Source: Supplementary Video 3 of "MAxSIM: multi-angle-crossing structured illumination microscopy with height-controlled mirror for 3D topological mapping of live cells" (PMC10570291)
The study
The authors build a light microscope that scans the angle of the excitation beam beneath a mirror held at a set distance above the cells. The resulting interference is fitted at each pixel to estimate membrane height.

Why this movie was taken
It is a live-cell example of the method. It shows one SKBR3 cell (human breast cancer line overexpressing HER2), its plasma membrane stained with WGA-Alexa 555; the related figure panel adds HER2 quantum-dot tracks, but no tracks are evident in the two frames checked. The surface is computed, not raw fluorescence. Colour gives fitted height h, from 12 µm (purple) to 30 µm (red); h is distance below the mirror's oxide layer. All fitted heights are kept regardless of fit quality, so some spikes may be fitting noise. The surface is probably basal (not stated for this movie). Single panel, 10 reconstructions, printed clock 3.45 to 34.50 s, about 3.45 s apart. Scale bar 5 µm.

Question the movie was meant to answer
What does the membrane height map of a live cell look like, and does it change over about half a minute?

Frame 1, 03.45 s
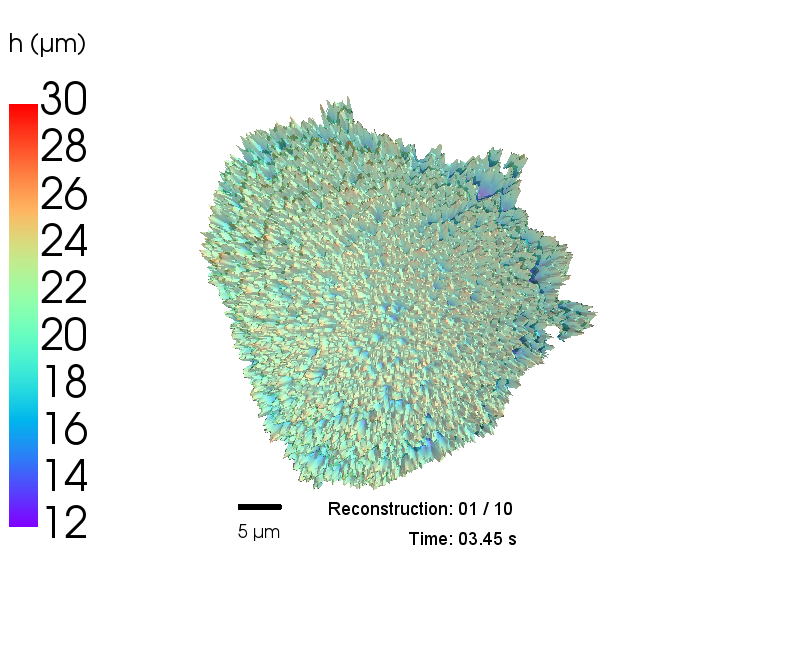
The system is the plasma membrane of one living SKBR3 breast cancer cell, spread to roughly 45 µm across. WGA binds sialic acid and N-acetylglucosamine on surface glycoproteins and glycolipids, so the dye traces the membrane's sugar coat rather than HER2 itself. In adherent cells generally, integrin adhesions hold the lower membrane near the substrate, while cortical actin and membrane tension set its shape and actin polymerization pushes out the edge. In other work, HER2 overexpression promotes ruffles and protrusions, where the receptor is often enriched. The experiment asks whether membrane height can be mapped in a live cell, and whether it shifts over half a minute, long enough for ruffling but short for migration.

At this first time point the cell is well spread, and most of its membrane fits at about 20–24 µm below the mirror, as expected of a broadly flat, probably basal, surface. One side carries irregular projections, probably lamellipodial or ruffling edge. Patches there fit at 12–17 µm, nearer the mirror, which could mean lifted membrane or poor fits where label is sparse. The dense micrometre-scale spikes are probably largely fitting noise, since neighbouring membrane could hardly bend so sharply; their radial splay suggests perspective, not cell architecture.

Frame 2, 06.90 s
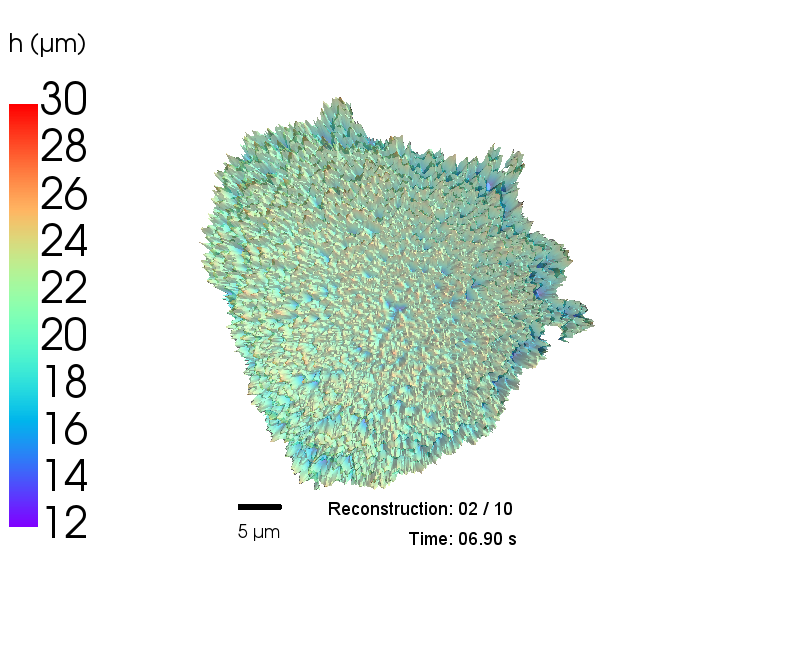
The cell holds its spread shape over these 3.45 s. Its margin and the projections on the irregular side keep their places, including the gap beside the most protruding one. That fits the biology: in other cells, actin polymerization typically advances a lamellipodium by a few micrometres per minute, so only about 0.1–0.3 µm would be expected here, too little to resolve on this jagged margin.

Most membrane still fits at about 20–24 µm, while many fine spikes rearrange with no travelling pattern. The rearrangement is not complete: dips and peaks about a micrometre wide partly recur in place, with a correlation near 0.45 between the two maps. A cortex-backed membrane would hardly remodel by micrometres everywhere at once, so the changing part is probably mostly fitting noise. The recurring part must come from something that stays put, such as local membrane shape or label density.

The patches that recur are the clearest of these. Membrane near the cell centre and along the projecting side again fits closer to the mirror, though the patch outlines change. These may be places where membrane lifts off the substrate between adhesions, or where weak or layered label repeatedly biases the fit. Two time points cannot separate these.

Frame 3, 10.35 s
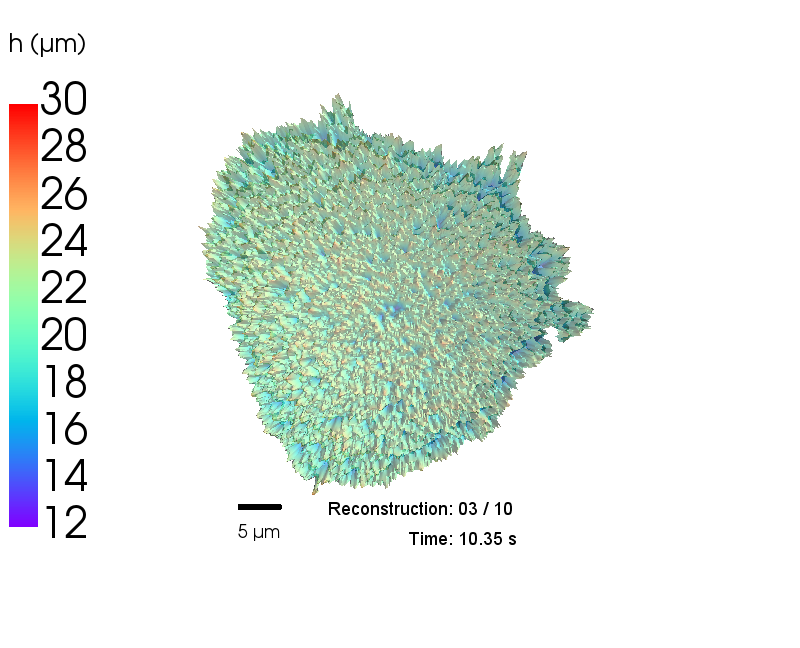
The cell keeps its overall shape for a third time point, with most membrane still fitting at about 20–24 µm, so its cortex and adhesions are probably holding that shape with no resolvable spreading or retraction. The paired prongs on the projecting side look more separated and the gap beside the foremost projection looks narrower. Ruffling could do this, but the changes are no larger than the spike flicker along the margin.

Only some of the low-h patches persist. The one near the cell centre recurs in altered outline, whereas a smaller patch between it and the projecting side has faded, so that one was probably a transient fit error.

My earlier idea of membrane lifting between adhesions now looks weak: such gaps are typically well under a micrometre, whereas the central patch differs from its surroundings by several. Upper membrane or WGA-labelled endosomes, since live cells internalize this lectin, could bias the fit there instead; this map cannot tell.

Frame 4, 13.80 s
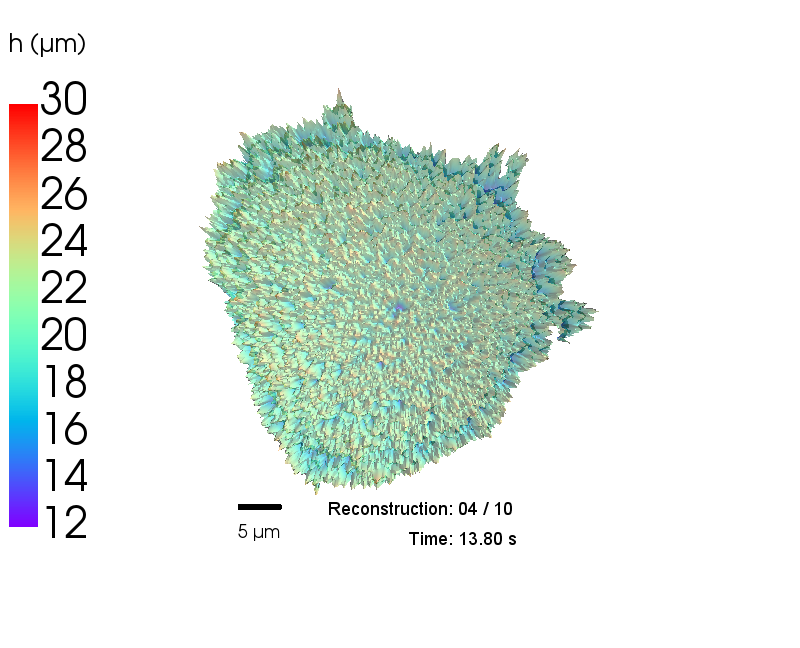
The cell still holds its spread outline nearly 14 s into the recording, with no sustained advance or retraction, so its adhesions and cortex are probably keeping the footprint fixed on this timescale. The separation I noted between the paired prongs has partly reversed, so it now reads as margin flicker rather than ruffling.

The low-h sites are sorting into lasting and passing ones. The central patch recurs at almost the same place, smaller and fitted down to about 13–14 µm, its deepest so far, while a small patch appears on the side away from the projections. The base of the prongs and the neighbouring lobe again fit at about 14–16 µm. Persistence there suggests something local to the cell: in other cells, ruffles fold membrane upward by a few micrometres, which could lower h at an edge, but thin, weakly labelled membrane could bias the fit just as repeatedly. Neither needs the membrane to have moved.

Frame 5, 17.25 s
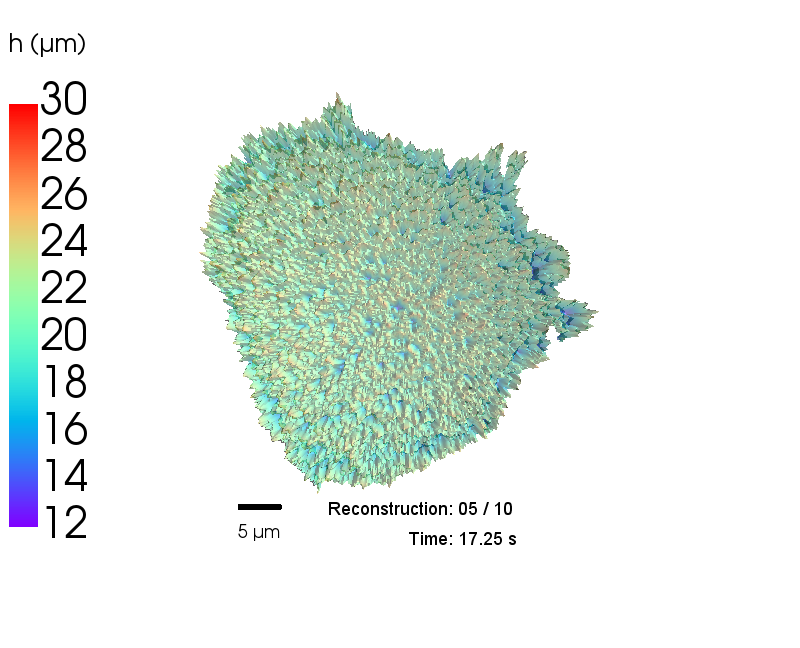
The cell keeps its footprint halfway through the recording, and the prongs, neighbouring lobe and foremost projection all remain, so adhesions and cortex are probably still holding the margin. The lobe looks rounder, but only by about the size of the edge flicker.

On the projecting side, the low-h zone lasts while its deepest point changes. The prong base now fits less low, near 15 µm, and the foremost projection drops to about 14 µm. These sites lie more than 15 µm apart, too far for one ruffle to travel in 3.45 s, since ruffles typically move at micrometres per minute. Separate local folding is possible, but unstable fits in thin, weakly labelled membrane seem likelier.

The central patch recurs in place, still near 14–15 µm, and a new dip deepens about 4 µm from it, whereas the small patch away from the projections has faded and was probably transient. The central persistence argues against a single motor-driven endosome, which could travel micrometres between reconstructions. A stationary endosome cluster or fixed fold remains possible, as does a repeated fit bias.

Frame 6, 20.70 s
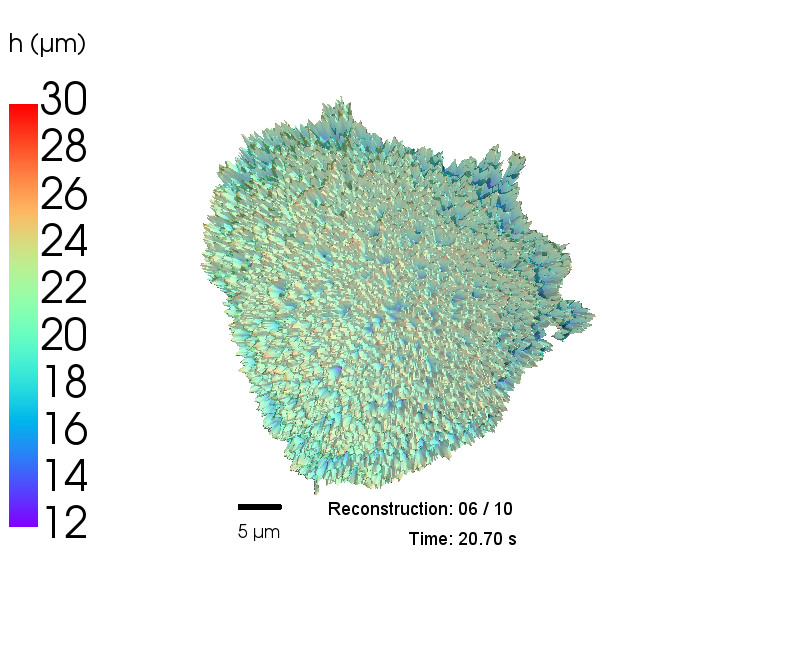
The cell still keeps its footprint at about 21 s, with every projection in place, so adhesions and cortex are probably still holding the margin. The gap beside the foremost projection now looks partly bridged, but only by a strip no wider than the edge flicker, so I would not call it new membrane growth.

The low-h points on the projecting side have swapped again: the prong base returns to about 14 µm while the foremost projection rises to about 15–18 µm. A return within seconds, with no matching change in outline, favours unstable fits in thin, weakly labelled membrane over ruffles folding and unfolding. Low h also extends along the margin beside the isolated spike-like projection, away from the prongs, so edge membrane in general may fit poorly.

The interior changes more than before. The central patch stays in place near 14–15 µm, and the dip about 4 µm away remains. A new dip about 5 µm from the centre, toward the prongs, falls by roughly 2 µm where the membrane had fitted at ordinary heights through the first five maps. Another site, about 10 µm from the centre, sharpens to about 13 µm from a weaker dip at nearly the same spot. Labelled endosomes arriving or membrane folding could start such dips, but one map cannot tell these from fit errors.

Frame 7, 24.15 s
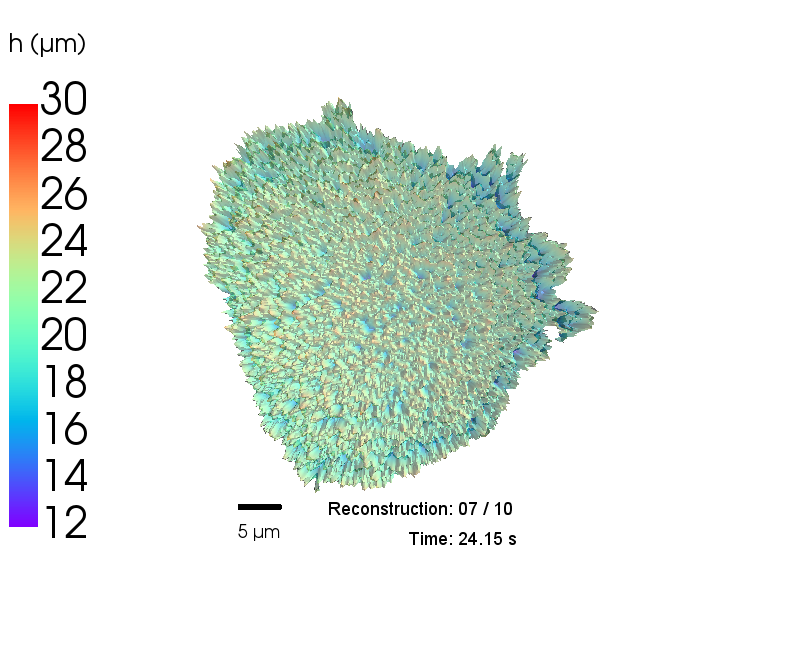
The cell still holds its footprint at 24 s, with the prongs, lobe and foremost projection all in place, so its adhesions and cortex are probably still fixing the margin. The strip that partly bridged the gap beside the foremost projection has thinned, which supports reading it as edge flicker.

The interior low-h sites now behave differently from one another. The central patch is at its weakest, near 16 µm, but still lies at the same spot. The site about 10 µm away, at 13 µm one reconstruction ago, is lost among the surrounding spikes and was probably transient. The two other dips, about 4 and 5 µm from the centre, hold near 15–16 µm. Independent fit errors would not readily persist at the same spots, so these places probably carry something local, such as slow-moving labelled endosomes or a small fold, or else a label pattern that keeps biasing the fit.

The projecting side remains low, at about 14–16 µm along the prong bases and the base of the lobe. Perhaps its thin edge membrane is weakly labelled, or genuinely folded upward; the map cannot separate these.

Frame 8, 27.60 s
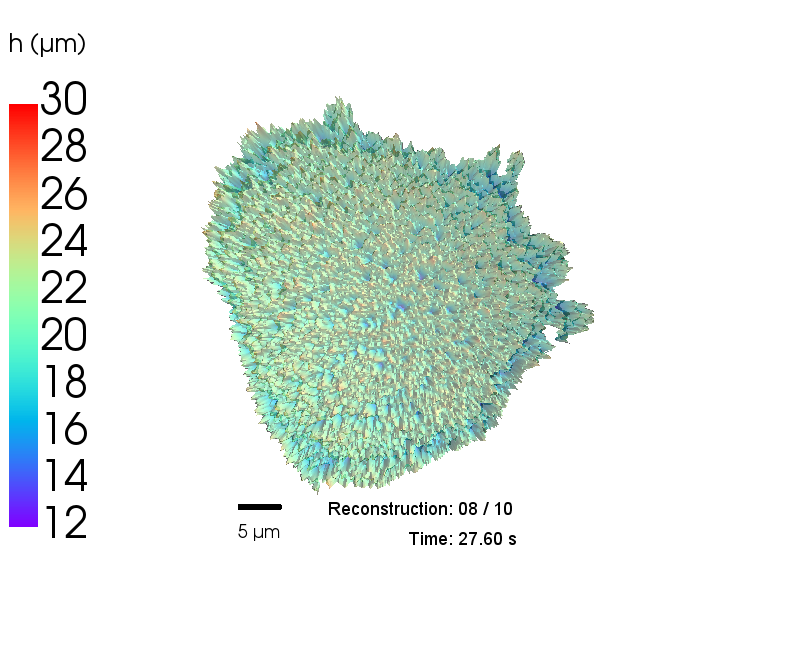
The cell keeps its footprint at 27.6 s, with the prongs, lobe and foremost projection all in place, so its adhesions and cortex are probably still holding the margin. The foremost projection looks blunter and the outer prong slimmer, but only within the edge flicker, so neither shows retraction.

The central dip deepens again to about 14–15 µm, within half a micrometre of its faint position one reconstruction ago. The dip about 5 µm away, toward the prongs, is also near 14 µm for a third successive map, and the one about 4 µm away on the opposite side lasts at about 15–16 µm. Sites that hold their places while changing in depth fit something stationary, such as an endosome cluster, a small fold or a patch of uneven label, whose fit is noisy. They do not suggest transport, because none shifts steadily.

The projecting side stays lower than most of the interior, though the prong and lobe bases now fit mostly near 14–16 µm. Low points also dot other margins, which suggests that edge membrane generally fits lower, probably because it is thin and weakly labelled, although local folding on the projecting side remains possible.

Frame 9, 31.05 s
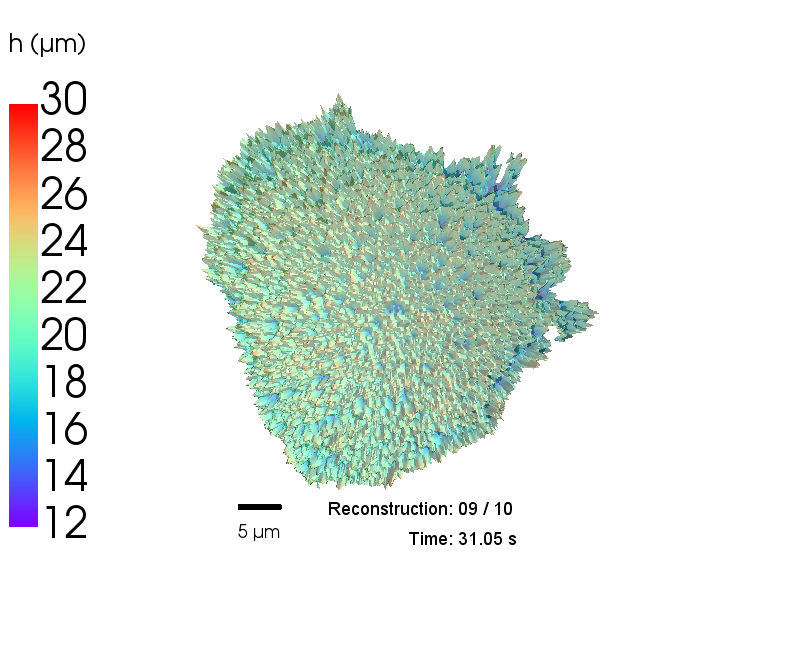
The cell still keeps its footprint at 31 s, with the prongs, lobe and foremost projection in place, so adhesions and cortex are probably still holding the margin. The slit between the prongs cuts deeper and the foremost projection looks more pointed, but both shifts are about the size of the edge flicker, so neither shows a protrusion growing.

The central dip, now broader, recurs at about 14–16 µm within about 1 µm of its last position. Its neighbour roughly 5 µm away, toward the prongs, is shallower, near 16 µm, but has now lasted four maps. A stationary endosome cluster or fold could underlie either. The central site lies near the middle of the spikes' radial splay, where the view looks straight into pits, but other pits equally well placed for viewing do not recur so reliably. The viewing angle alone therefore does not explain it; uneven label still could.

The prong base fits at about 14 µm and the lobe base at about 15 µm, keeping the projecting margin low without matching outline change. Weakly labelled thin membrane remains likelier than active ruffling.

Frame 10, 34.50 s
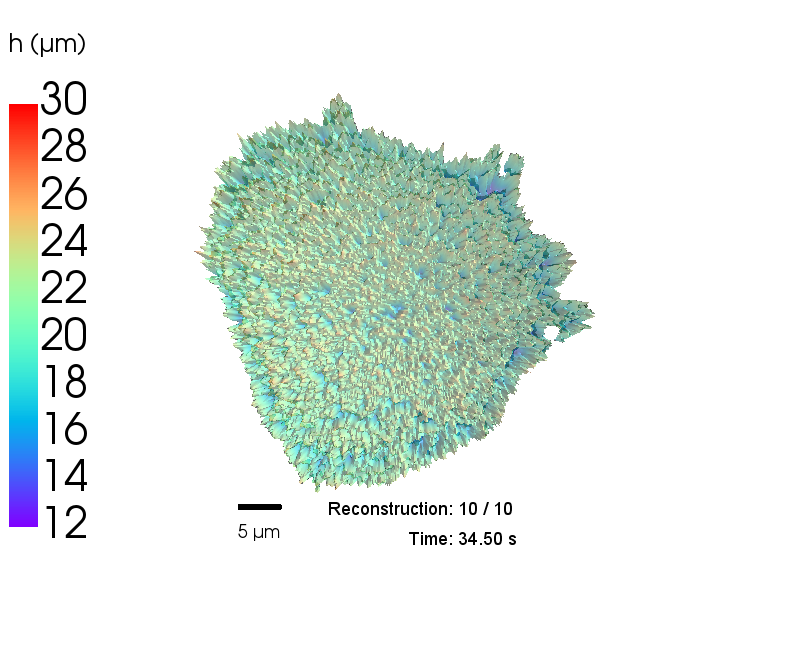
The cell ends the recording with the footprint it had at the start: prongs, lobe and foremost projection all remain, so adhesions and cortex have probably held the margin for half a minute. The outer prong looks stubbier and the gap beside the foremost projection is nearly enclosed again, but both features have fluctuated like this before, so neither shows growth or retraction.

The central dip recurs at about 15–16 µm, completing its recurrence through all ten maps within about 1–2 µm, which favours something local, such as stationary endosomes, a fold or uneven label. The dip about 5 µm away, toward the prongs, is present for a fifth map, roughly 2 µm below the fit there during the first five, whereas the one about 4 µm from the centre on the other side has mostly filled in. A third dip, about 6 µm away, deepens to about 14 µm at a site that was often low before.

The margin still fits about 1 µm nearer the mirror than the interior, as it did at the start, with the prong base lowest at about 13–14 µm. An upper dome would come nearest the mirror centrally, so this pattern better suits a basal sheet with poorly fitted or upturned edges. The map shows a stable cell shape and a few small sites whose fit changes and holds, but cannot show that the membrane there moved.

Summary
The plasma membrane of this SKBR3 cell is seen through WGA bound to surface sugars, so the map follows the glycocalyx-coated sheet rather than HER2. In adherent cells, integrin adhesions, cortical actin and membrane tension hold such a sheet in shape, while actin polymerization moves its edge. From 3.45 to 34.50 s, this cell kept a roughly 45 µm footprint, with its prongs, lobe and foremost projection in place. Most membrane fitted at about 20–24 µm throughout, probably the basal surface.

Many fine spikes rearranged at every step, faster and more widely than cortex-backed membrane plausibly could, so the changing part is probably mainly fitting noise. Yet micrometre-scale dips and peaks partly recurred (correlation about 0.45 between successive maps), so the map also carries stable local information. A central low site recurred in all ten maps within about 1–2 µm, weakest at 24.15 s. The projecting margin stayed lower, with lows near 13–16 µm, although its deepest points shifted.

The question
The movie answers partly. The map is a broad plateau at about 22 µm, with a rim about 1 µm nearer the mirror, lowest along the projecting side, and a recurrent central dip. The outline shows no sustained advance or retraction: its net trend stayed within about 0.3 µm around the margin, so an advance of a micrometre or more over a broad stretch should have shown. If the analysis used a preset outline, which the movie does not reveal, that steadiness would say less.

Heights do not all fluctuate at random. A dip about 5 µm from the central site appeared at 20.70 s, roughly 2 µm below its earlier fit, and held to the end. Another, about 4 µm from the centre, was low from 17.25 to 31.05 s. Such held changes are commoner than expected if the order of maps is shuffled, but they occupy under 1% of the interior. Because poor fits are kept, and label redistribution could mimic height, they cannot be called ruffling or membrane lifting. In this movie no HER2 tracks are visible.

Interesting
First, the central low site persists. It could be stationary WGA-labelled endosomes, a membrane fold, or a fixed label bias; WGA bound at the surface is endocytosed in other cells (PMC11430300). Confidence is high in the recurrence but low in the biology. Viewing straight into pits does not alone explain it, since no other well-viewed pit recurs in most maps. Test it by plotting fit residuals and comparing endosome markers with cells whose endocytosis is blocked.

Second, the 5 µm neighbour switches to a lower fit and stays. An endosome cluster arriving, or a fold forming, could do this within seconds. Confidence is moderate in the change and low in its cause. Test it with longer recordings, endosome and actin markers, and fixed cells, which should remove real motion but not noise.

Third, projections cluster on one side, where the rim is also lowest. In SKBR3 cells elsewhere, HER2 is enriched in actin-rich peripheral ruffles (PMC7344305) and Erbin supports both HER2 signalling and protrusions (PMC12090624). A companion movie of what appears to be the same cell shows HER2 spots over its whole surface, not only on the projecting side, so receptor presence alone does not explain the asymmetry. The asymmetry is clear; its cause is speculative, and thin, poorly fitted membrane could produce the low rim. Test it with residual maps and by imaging actin and active HER2 for several minutes, with and without HER2 or Rac inhibition.

